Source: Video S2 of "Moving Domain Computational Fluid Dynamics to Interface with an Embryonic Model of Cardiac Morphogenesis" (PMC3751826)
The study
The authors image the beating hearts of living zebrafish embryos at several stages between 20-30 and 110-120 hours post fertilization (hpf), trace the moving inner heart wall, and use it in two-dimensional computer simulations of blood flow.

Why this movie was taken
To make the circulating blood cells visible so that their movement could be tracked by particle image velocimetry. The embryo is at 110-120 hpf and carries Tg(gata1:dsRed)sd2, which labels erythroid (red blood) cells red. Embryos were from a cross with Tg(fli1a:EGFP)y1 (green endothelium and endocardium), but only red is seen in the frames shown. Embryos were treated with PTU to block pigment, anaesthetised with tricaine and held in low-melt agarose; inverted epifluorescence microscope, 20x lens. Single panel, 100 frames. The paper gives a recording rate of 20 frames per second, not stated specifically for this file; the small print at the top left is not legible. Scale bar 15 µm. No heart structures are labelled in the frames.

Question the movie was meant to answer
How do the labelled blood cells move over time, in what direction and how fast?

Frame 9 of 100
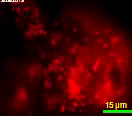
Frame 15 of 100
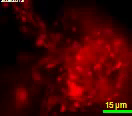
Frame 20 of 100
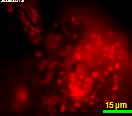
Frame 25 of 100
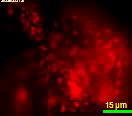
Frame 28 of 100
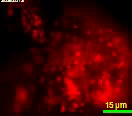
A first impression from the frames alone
Faint specks outside the pool seem to swing with the beat, giving a possible wall-motion record of upstream contraction. Seen: a dim speck in this zone holds nearly one position before each transfer (6, 23, 40, 57, 74, 91). A similar speck lies roughly 4-6 µm farther toward the chamber interior by the bar after transfer and in early refill (12, 28, 46, 63, 80, 97), and the resting position is occupied again by late refill (17, 54, 71, 88). Neighbouring faint specks seem to do the same. The notes treat this zone as sparse or as supply cells. Inference: these may be cells held on or near the upstream chamber wall, moving inward as that chamber contracts. That would be direct evidence that active contraction of the pool chamber accompanies each transfer, whereas the notes rely on redistribution of haze. Identity across the fast step is not certain in sampled, compressed frames.

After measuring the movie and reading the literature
Stuck bright cells ride the beating heart
In one film of red-labelled blood in a young zebrafish heart, a few bright specks do not flow away but swing out and back with every beat, carried by moving tissue, while the faint cells in the dark area beside them simply pass through.

The first reader suspected that faint specks between the incoming file of blood and the bright pool swing with the heartbeat, and might record a contracting upstream wall. The swinging is real for some specks; the place and direction are not as described.

In the dark zone proper, the claim fails. Six of six specks seeded there were lost within a beat: they returned in 1 of 30 trials, and space-time plots show one-way streaks. These are blood cells in transit, joined by eye into one.

Beside the pool, and slightly above that zone, are persistent specks. Eight were tracked. Four (A, C, F, H) return in 5 of 5 testable beats and pass a forward-backward check in 6 of 6, at all three tracker settings. The clearest, H, rises 9.4 px and returns in each beat, with a spread of 0.2 px; static landmarks stay put. The specks move by different amounts and A and H draw together in 6 of 6 beats, so tissue is deforming and the camera is not shaking.

Direction went against the reader. No unambiguous speck moves clearly toward the pool; H and A move away. One, B, seemed to move inward, but its track is ambiguous: a second feature, about 16 px higher, also traces back to it. I withdraw it.

Which chamber contracts? The paper's Figure 1e is a mirrored frame of this view. Seven landmarks, read by eye, match to 1.25 px, placing 'A' among the persistent specks and 'V' in the pool. Inflow timing agrees: the file stands still in late filling, then runs as the pool empties and after. The transfer is thus probably ventricular ejection (inference, 80%). The larger swings follow pool brightness with almost no lag (H r = 0.91). So something moves in step with pool contraction, which is the part of the interpretation that survives. Whether the specks lie in the atrial margin or in tissue over the heart, and what drives them, is untested; there is no simultaneous wall trace.

This is ordinary physiology. The paper traces walls in green, Video S1 shows the junction swinging, and PMC8284633 measures wall and blood together. The paper's text and eight figures, all seen, do not mention the specks. What is left is small: one movie has stationary specks usable as tissue markers, and one of them, C, creeps 1.3-2.0 px per beat. Distances in um and times in seconds are unsafe.

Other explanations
1. All are passing cells replaced each beat. True for 6 of 6 dark-zone seeds; against it for A, C, F and H, 5/5 returns and 6/6 forward-backward, one-beat patch likeness 0.90. For those four: 3%.
2. Upstream wall moving inward as the pool contracts. For: only B, now ambiguous. Against: no unambiguous speck moves clearly inward; H and A move away. 5%.
3. Pool is the atrium and the lower-right flash the ventricle. For: a large upper pool passing brightness on. Against: inflow stalls before, not during, pool emptying; the paper's labels. 15%.
4. Specks in overlying pericardial tissue or skin, nudged by the heart. For: excursion falls with distance (G 12.4, H 9.4, A 4.6, K about 2, F 1.2 px). Not excluded. 40%.
5. Cells trapped in an eddy. Against: fixed positions with 0.2-0.4 px beat-to-beat spread for H and A. 3%.
6. Compression or tracker artefact. Real for B's apparent inward step; for H excluded by a continuous kymograph and three step limits. 2% for H.

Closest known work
Nearest opened outside the source: PMC8284633 (passages), cmlc2:GFP with gata1a:dsRed at 3-5 dpf, ventricular wall displacement and blood cells measured together at 200 volumes/s. Same: wall motion and blood over the beat. Differs: wall motion is read from myocardium, not stationary red specks. 
PMC3751826 (source, opened): wall motion from GFP, specks visible but unmentioned.
PMC13312083 (opening only): tracks cardiomyocyte nuclei for deformation; same principle, other cells.
PMC7604347, PMC9616726 (openings only): immune cells at the larval heart; possible identity, different labels.
Left as new: only that this red-only movie contains non-flowing specks that record tissue motion.

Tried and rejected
B's rightward, inward step: withdrawn, since a second feature also backtracks to B. The H-B stretch of about 45%: dropped because it depends on B. J: excursion inconsistent. G's last beat: track unsafe. Wrong-period folding: 99th-percentile variance explained falls from 0.78 at 17 frames to 0.18-0.39 at 11-15.5 and 19-21, but the dark zone hardly changes (0.20 against about 0.16). Dark-zone mean brightness: no clean beat. Optical flow: a guide only, since brightness changes imitate motion. Video S1 junction against ventricle brightness: weak (r = 0.44), not used.

